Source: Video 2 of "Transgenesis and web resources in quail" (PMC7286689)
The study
The authors make transgenic Japanese quail by injecting plasmid and transfection reagent into the bloodstream of embryos, aiming at the circulating primordial germ cells. They describe three fluorescent lines and a community website.

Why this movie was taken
It is a proof of concept for live imaging with one line, TgT2(CAG:GFP-CAAX-IRES-NLS-mCherry), which carries two reporters under a ubiquitous promoter: GFP-CAAX marks cell membranes (green) and NLS-mCherry marks nuclei (red). A living embryo, E2.5 in the caption (the text says 2-day-old), was kept at 38°C and filmed with a Leica Thunder Imager Model Organism stereo microscope and 5x lens, at higher magnification than the companion Video 1. It was otherwise unmanipulated as far as stated. Single panel, both colours merged. The caption gives one image every 10 min for 12 h, but the file has only about 43 distinct frames, so the true interval or duration is uncertain. No clock or scale bar is visible in the first and last frames; orientation is not stated.

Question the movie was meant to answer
At this magnification, which tissues can be seen to move or change shape in the living embryo, and in what direction?

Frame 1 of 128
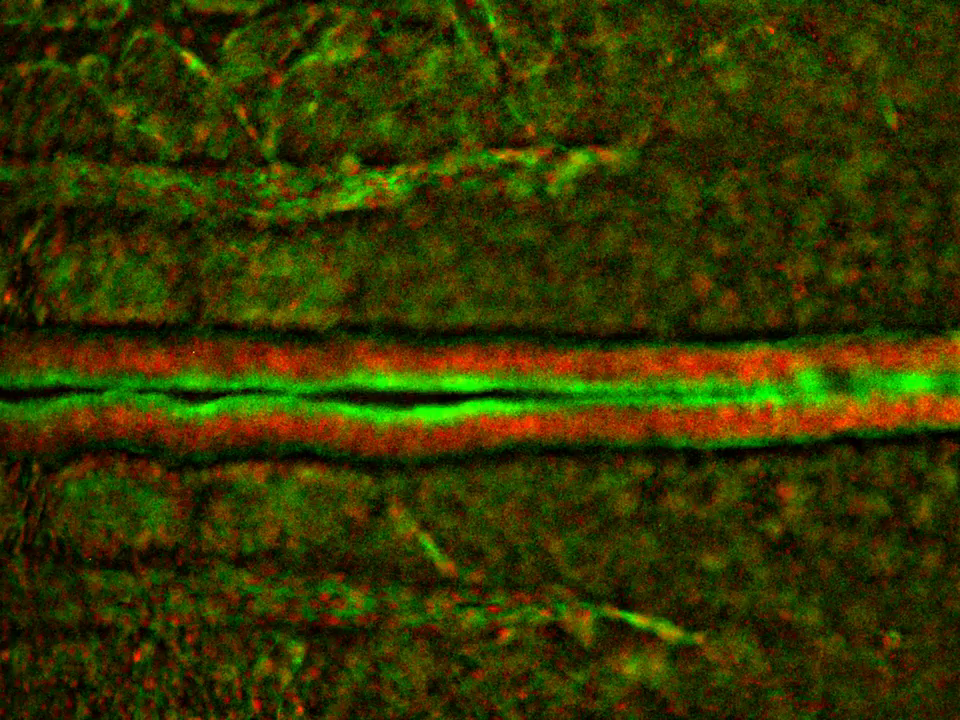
This is the trunk of a quail embryo building its axis from head to tail. The neural tube runs along the midline. Its pseudostratified epithelium packs nuclei (NLS-mCherry) basally and crowds membrane (GFP-CAAX) at the apical surface, around a slit-like lumen that is wider in places and barely resolved toward one end. Flanking it, the paraxial mesoderm forms paired blocks separated by faint clefts at one end, and grades into unsegmented tissue at the other. The blocks are somites and the rest is presomitic mesoderm, so that end is probably posterior.

In amniotes, a segmentation clock and posterior signals that retreat with axis elongation set where each somite pair separates, and its cells then epithelialise. Lateral to the somites, a cellular strand on each side tapers posteriorly into a membrane-rich tip. Its position and shape suggest the nephric duct, which is known to extend caudally by cell migration, but assembling vessels could look similar. Farther out on one side, a mesh of thin cords is probably the vascular plexus.

With both reporters ubiquitous, tissues are identified by architecture alone. The movie tests whether segmentation, strand extension and neural tube shaping can be followed live. For now segmentation is partway along this stretch, and no movement can be judged from one frame.

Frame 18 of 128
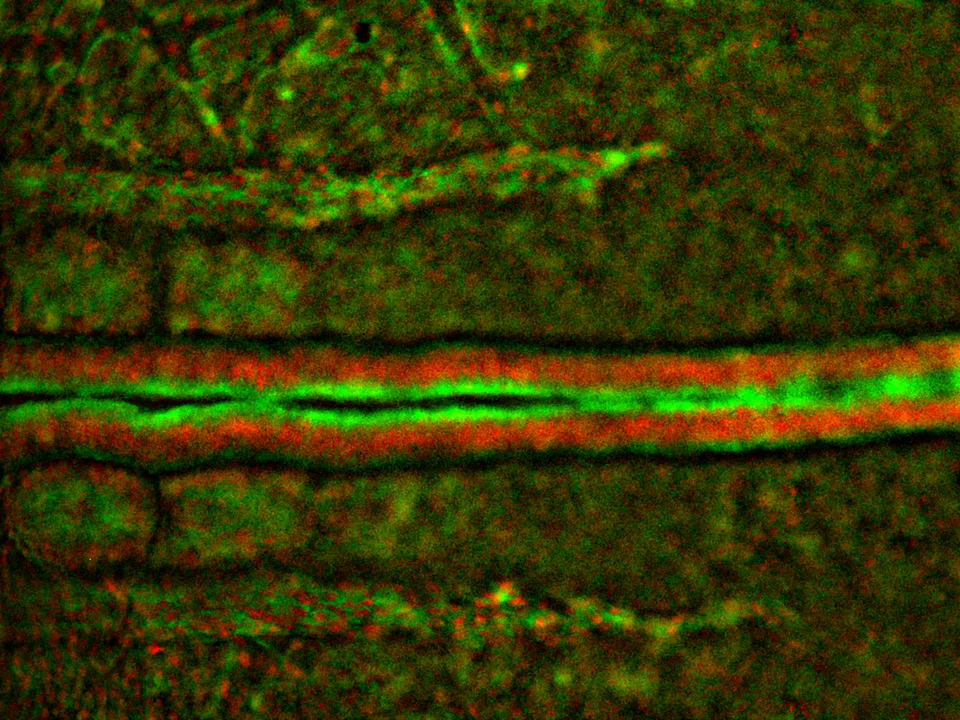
The paraxial mesoderm is completing a somite boundary on each side of the neural tube. The faint cleft between the two blocks has deepened into a continuous gap, and the more anterior block on one side has rounded up, with NLS-mCherry nuclei around its rim and GFP-CAAX signal in its core. That is the layout of an epithelial somite, with apices facing inward and nuclei held basally. A weaker edge is emerging behind the next block, so segmentation is progressing posteriorly.

Both lateral strands now end farther posterior, while the somites have shifted anteriorly, so the strands have gained ground on the mesoderm. On one side the tip advances slowly; on the other, a branched front appears mainly late in the interval, and a focus change could exaggerate that. This favours the nephric duct, whose leading cells migrate caudally in chick, though vessel assembly remains possible.

The somite cleft also moves away from a dark gap in the posterior neural tube that stays nearly fixed, suggesting axial stretching or sliding between tissues. The slit lumen lengthens slightly posteriorly.

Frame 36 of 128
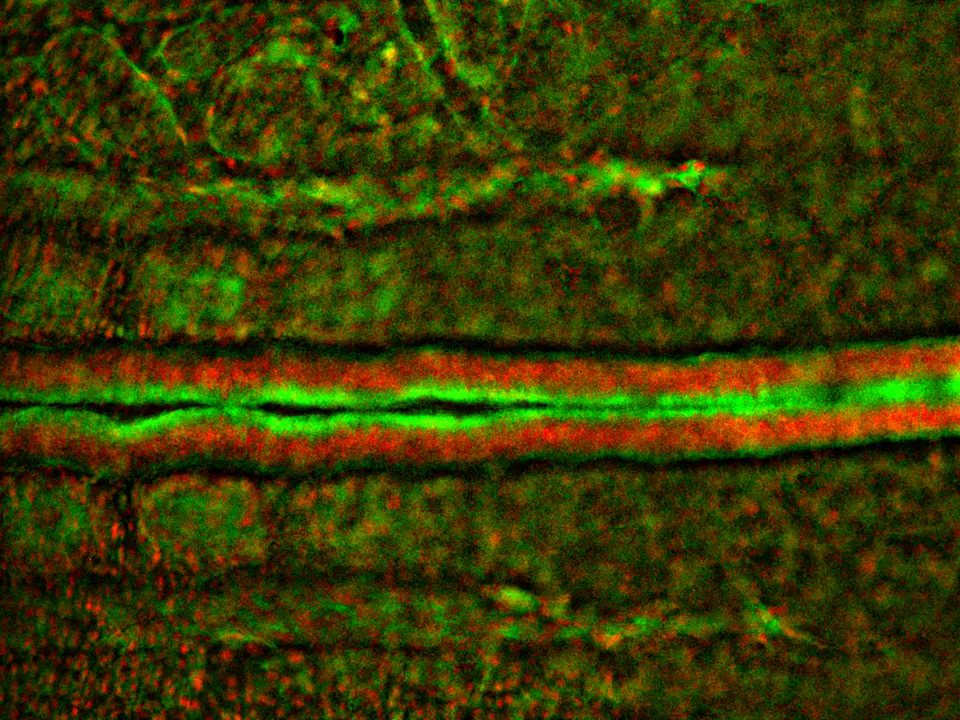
The paraxial mesoderm is epithelialising one block farther back. The second somite on each side has rounded up, with GFP-CAAX gathering in its core and nuclei toward its rim, and the next block posteriorly is starting to show the same membrane-rich centre, though no open gap bounds it yet. This fits the anterior-to-posterior sequence of the segmentation clock, with apical surfaces probably assembling at each core. Nuclei now visible in the open cleft could be invading cells, but similar speckle appears over neighbouring tissue, so overlying ectoderm coming into focus is likelier.

The narrow point in the neural tube lumen, opposite the second somite, drifts anteriorly by about as much as the somite cleft, while the posterior dark gap hardly moves. Here tube and somites probably stretch together rather than slide past each other. A second, weaker narrowing develops opposite the third block, one somite length behind the first. The lumen also opens farther posteriorly as a fine slit.

Both lateral strands keep advancing posteriorly, gradually, against this drift. Their tips become ragged and forked, as expected of migrating nephric duct leader cells, though sprouting endothelium could look alike.

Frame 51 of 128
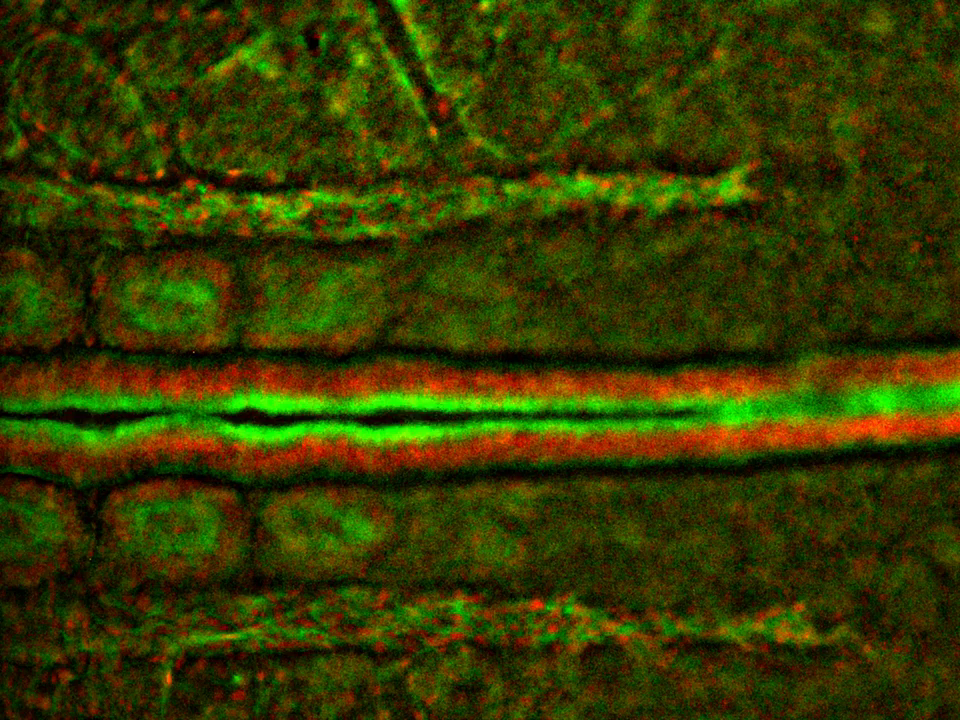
The paraxial mesoderm has separated another somite pair. An open gap now bounds the second somite posteriorly on both sides, appearing gradually through the interval, and a fainter, curved edge is closing off the third. The second somite shows a clear ring of NLS-mCherry nuclei around a GFP-CAAX-rich core, and the third is acquiring the same apical-inward layout, so epithelialisation continues as each boundary matures. Late refocusing into the somites exaggerates this crispness. It also clears the nuclear speckle from the older cleft, supporting overlying ectoderm over invading cells.

Both lateral strands extend modestly posteriorly while the somites drift anteriorly. One tip loses its side fork and becomes blunt, so the fork may have been a transient protrusion. The strands look like dense multicellular cords with no obvious lumen, unlike the channel with paired membrane walls farther lateral, probably a vessel. This strengthens the nephric duct reading without proving it.

The neural tube lumen opens farther posteriorly and widens slightly, perhaps through fluid filling or wall separation.

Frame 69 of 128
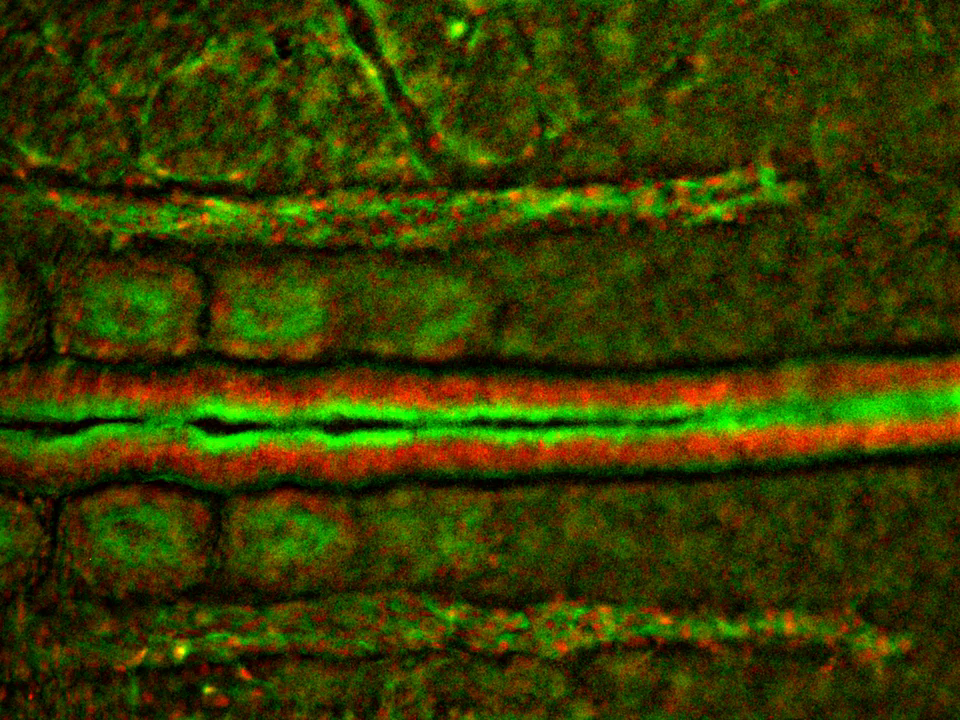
The neural tube is showing the rhythm of its somites more strongly. The lumen was already pinched opposite the second somite and slightly narrowed opposite the third block; now the third narrowing tightens and another forms opposite the fourth, so short openings alternate with stretches where the GFP-CAAX-rich apical surfaces almost meet. The pinches recur at about one somite length, roughly opposite somite bodies, and the openings and slight outward bulges of the wall lie near the clefts. Each pattern drifts anteriorly with its somite. Work in chick shows that somites can impose such segmentation mechanically on the neural tube, so the rounding blocks probably squeeze it here. Fluid filling, suggested earlier, would not by itself explain this periodicity, and the posterior end of the slit does not advance.

The paraxial mesoderm meanwhile opens the cleft behind the second somite more clearly. A fourth block gains a membrane-rich core and, on one side, a faint posterior edge, though no clear gap separates it from the third.

Both presumed nephric ducts advance posteriorly by about as much as the somites drift anteriorly. One tip splits again, consistent with changeable leader-cell protrusions.

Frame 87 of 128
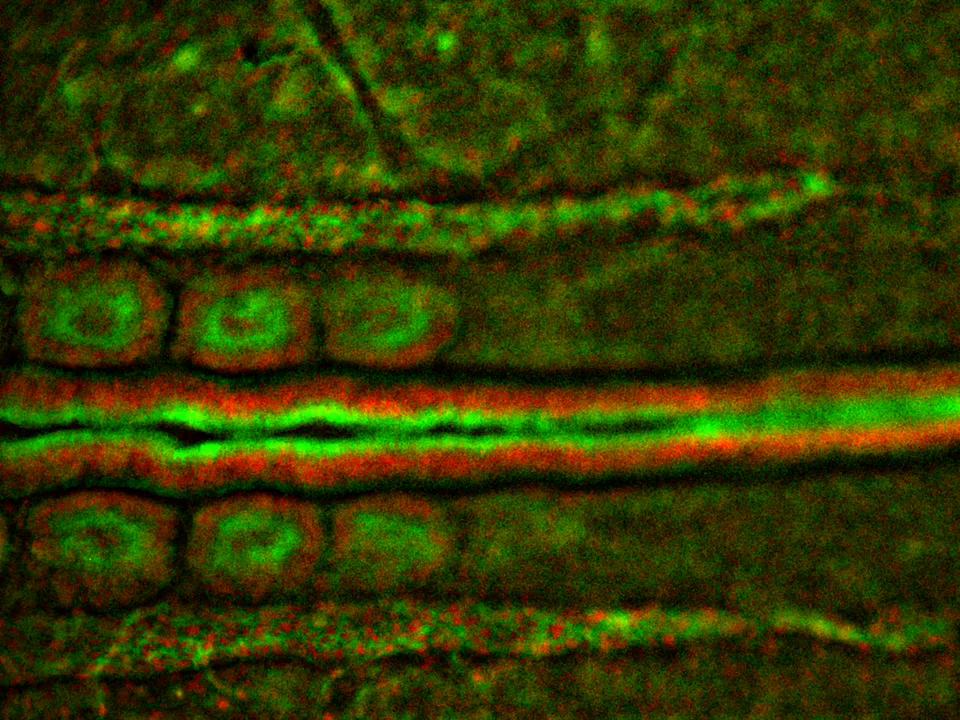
The paraxial mesoderm has freed its third somite pair. The gap behind the third somite, which separates it from the fourth block, opens first on one side and only later on the other, where the fourth block's rounded posterior edge was already emerging, so the two sides are slightly out of step. The fourth block still joins the presomitic mesoderm behind it but now shows rim nuclei around a GFP-CAAX-rich core, while the second and third have sharper rings with a few central nuclei, probably the mesenchymal somitocoel cells known in chick somites. A late refocus exaggerates this final clarity.

The neural tube keeps its beaded lumen, with openings opposite the clefts behind the second and third somites and a smaller one near the fourth's new edge. This continued register supports mechanical coupling, although the pinch beside the fourth block preceded its clear gap, so an open cleft is not required.

Both presumed ducts advance posteriorly as somites drift anteriorly. The better-resolved tip stays about three and a half somite lengths behind the newest gap, as it did when the previous gap opened; chick nephric ducts also keep a constant interval from the newest somite boundary (PMC4510593). The other draws out a thin neck behind its tip, perhaps because leader cells are pulling ahead of followers, though part of the strand may simply leave focus.

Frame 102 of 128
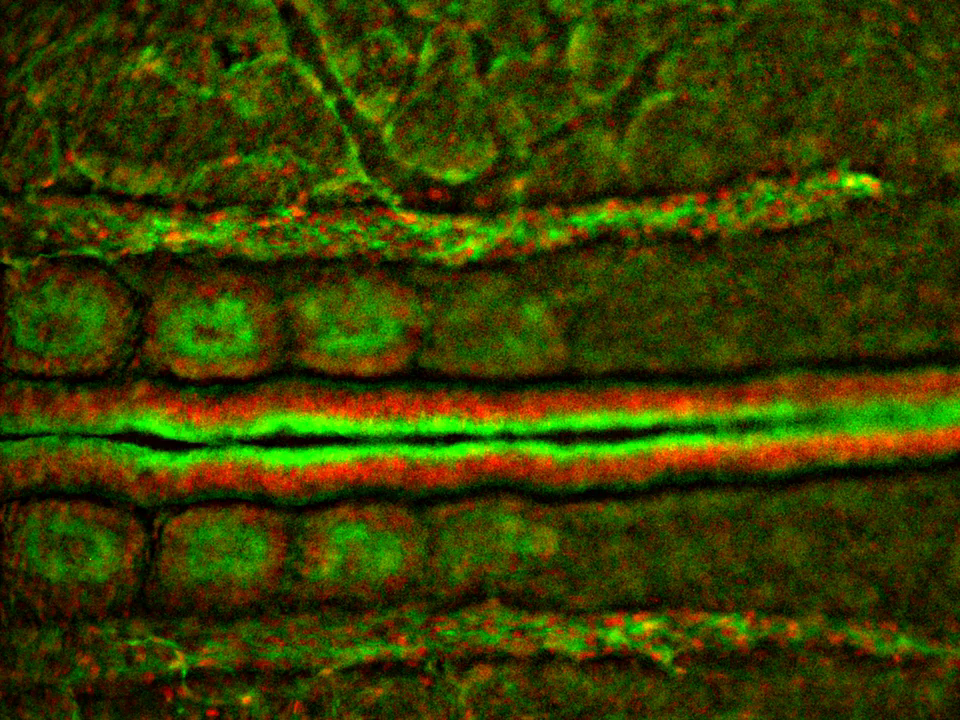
The paraxial mesoderm is shaping a fifth somite pair. A narrow gap begins to bound the fourth somite posteriorly on one side, while on the other a curved edge is open mainly next to the neural tube. The block behind each gains a GFP-CAAX-rich core and a faint posterior edge, but no clear nuclear ring yet, so epithelialisation is still incomplete.

The neural tube lumen, whose posterior end had stalled, now shows a fine slit farther back, and the pinches farther forward soften. Both changes come mostly in one step as focus returns, so the image plane may have reached a more open level of the tube; separation of apical surfaces, relaxing somite squeeze or rising lumen pressure are possible but not shown. A weak narrowing now lies opposite the fifth block, which is consistent with coupling.

One presumed duct tip ends farther posterior, though most of this gain also appears as focus returns; the other reaches the field edge. The latter's neck thins further, then fills as focus changes, weakening the idea of leaders pulling ahead.

Lateral vessels appear as branching channels around rounded tissue islands, typical of a vascular plexus, though refocusing reveals much of this. Strands and nuclei in the cleft behind the second somite could be intersomitic endothelium or overlying tissue.

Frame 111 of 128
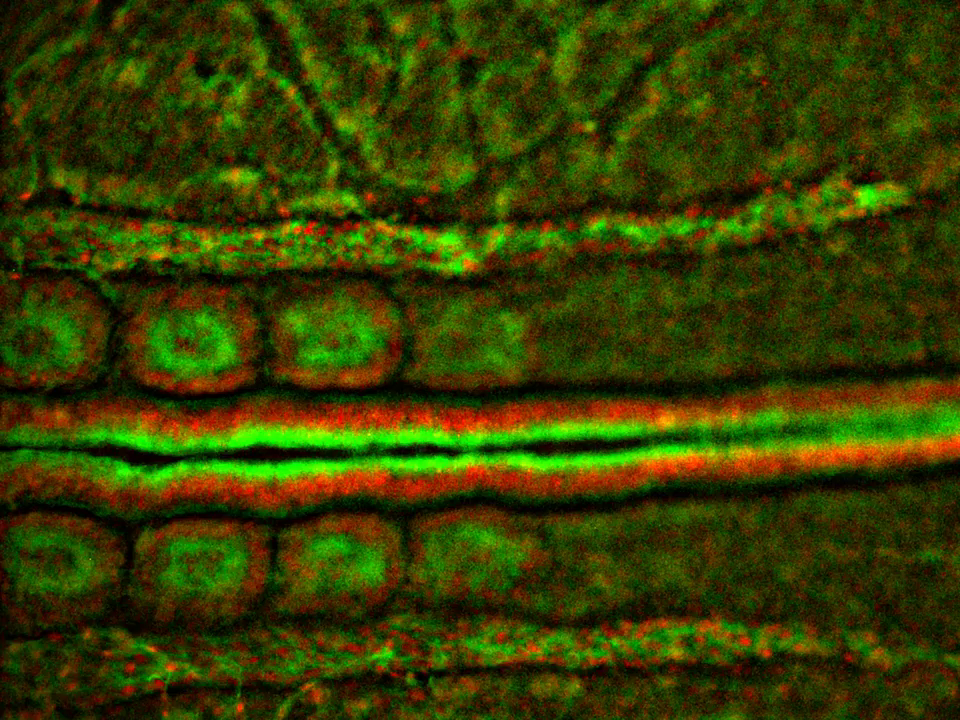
The fourth somite pair separates while the fifth lags behind it. An open gap now runs behind the fourth somite on both sides, leaving the fifth block with a rounded, free anterior border. The fourth's gap to the third also sharpens, and on one side its GFP-CAAX-rich core resolves into a rounder ring with a few central nuclei, probably the start of a somitocoel like the third's. The fifth block has a hint of rim nuclei on one side only, and its posterior edge has no open gap. Focus differs between the two sides, so this asymmetry may not be a true timing difference.

The better-resolved presumed nephric duct thrusts a pointed tip posteriorly early on, then holds its place as a blunter, membrane-rich cluster while the somites keep drifting anteriorly. It therefore still gains on them, perhaps by alternating leader-cell extension and consolidation. The other duct loses its side spur as its end blurs, so retraction is uncertain.

The neural tube lumen keeps a narrowing opposite the fifth block, slightly tighter than before, while the stretches opposite the third and fourth somites stay open as a slit. Squeezing may therefore be strongest beside the block now rounding up and ease beside older ones.

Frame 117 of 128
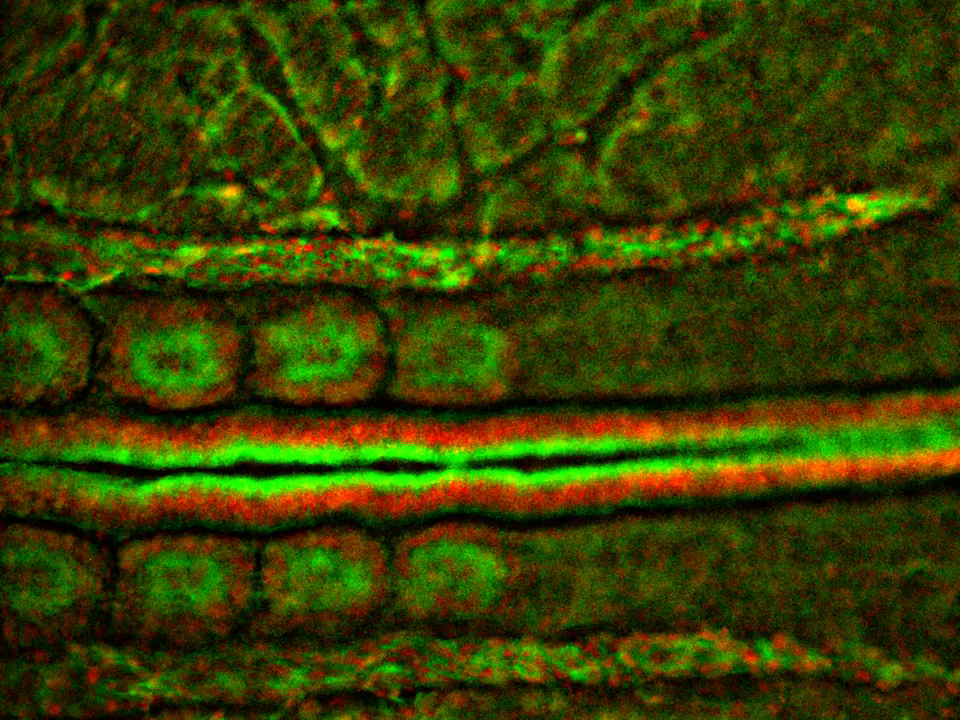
The fifth somite pair is epithelialising. On both sides the fifth block becomes rounder, with a clearer GFP-CAAX-rich core and more NLS-mCherry nuclei around it, including posteriorly. Its posterior border still lacks an open gap. Both sides now look similar, so the earlier asymmetry was slight or due to focus.

The neural tube lumen tightens opposite the middle of this pair until its apical surfaces appear to touch, while it stays open near the block's two ends. The pinch drifts anteriorly with the somites, which supports squeezing by rounding blocks and again shows that an open posterior cleft is not needed.

The better-resolved presumed nephric duct resumes its advance, mostly late in the interval, as its blunt cluster becomes a pointed tip. This fits the suggested alternation of pause and extension. A membrane-rich landmark on its shaft moves anteriorly with the somites. If it belongs to the duct, the duct is lengthening rather than sliding as a whole, probably because its leaders pull on, or outpace, the followers. The other duct's end is too blurred to judge.

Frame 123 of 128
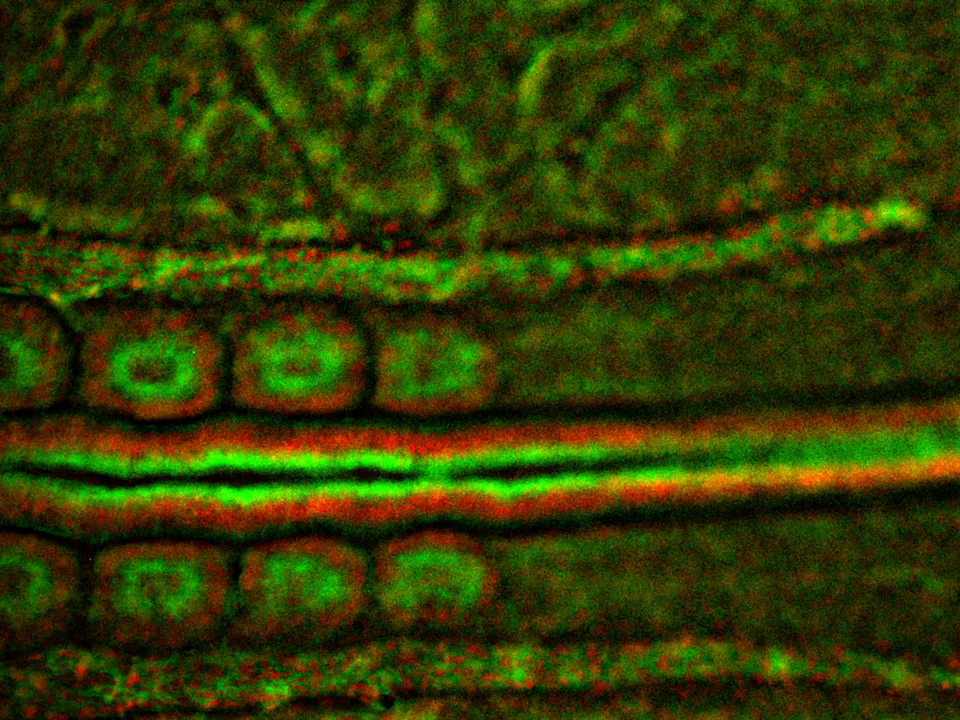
The fourth and fifth somite pairs are consolidating as epithelial balls, and no new boundary opens behind them. On one side the fourth somite's GFP-CAAX-rich core resolves into a cleaner ring around a few central nuclei, which supports the nascent somitocoel reading. The fifth pair's posterior faces become smoother and more nuclei-lined on both sides, yet still meet the presomitic mesoderm without a clear gap, so basal cell alignment here seems to precede physical separation. Late focusing into the somites, which blurs the vessels, exaggerates part of this.

The neural tube lumen stays pinched opposite the fifth pair's middle, and the contact drifts anteriorly with the blocks, so the coupling persists. It looks broader only in the last image, as focus changes.

The better-resolved presumed nephric duct pauses again. Its pointed end becomes blunt and roughly holds its place while the somites and its shaft landmark move anteriorly, so it is probably still lengthening. Defocus may hide a fine leading protrusion, leaving retraction unproven.

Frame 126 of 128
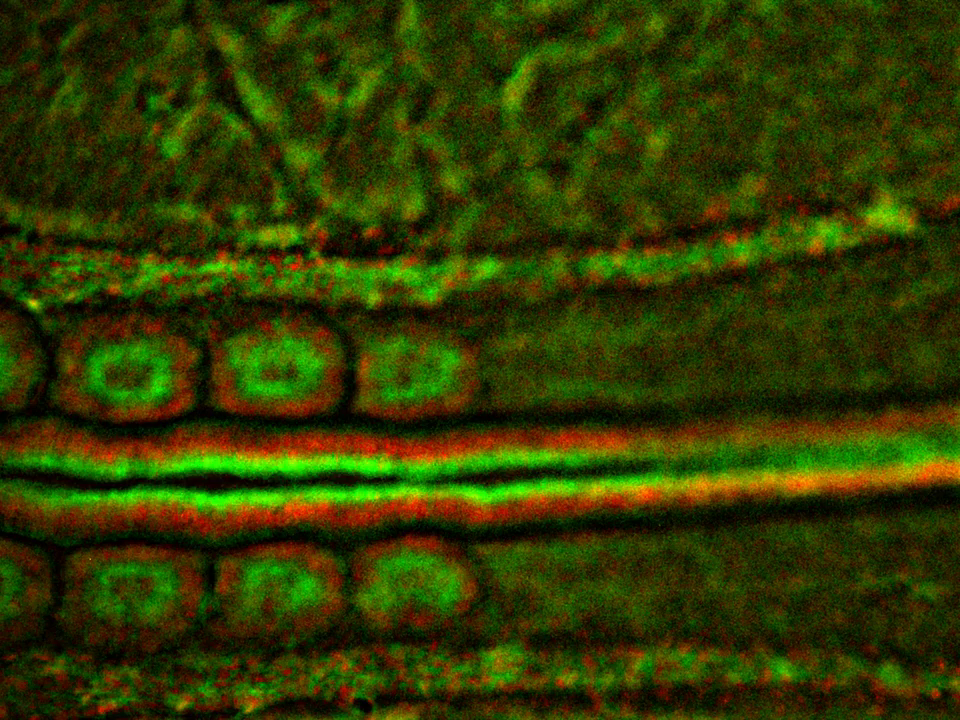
The anterior somites of this group are setting an epithelial ring apart from a central core while the axis stretches. On the better-focused side, the third somite's GFP-CAAX-rich ring widens slightly around its central cells, and the fourth has a distinct small centre inside its own ring. The centres hold nuclei, so these are probably cell-filled somitocoels rather than empty cavities, although a small focus change could contribute. The fifth pair keeps its rounded posterior faces, still without a clear gap.

The whole trunk drifts anteriorly about twice as far in this step as in the one before. Somites and neural tube move together, and the shift falls off smoothly toward the tail, to about half at the posterior end of the presomitic region. This gradient fits axial lengthening better than uniform drift. Most of the stretch lies behind the somites, because the clefts within the row move almost equally.

The neural tube lumen stays open near the clefts in front of the fourth and fifth somites. The pinch opposite the fifth persists, but the contact looks shorter, so its recent broadening was not sustained.

The better-resolved presumed nephric duct barely shifts anteriorly at its blunt, slightly spurred tip, while its shaft landmark travels with the somites. It still appears to be lengthening, without a new advance.

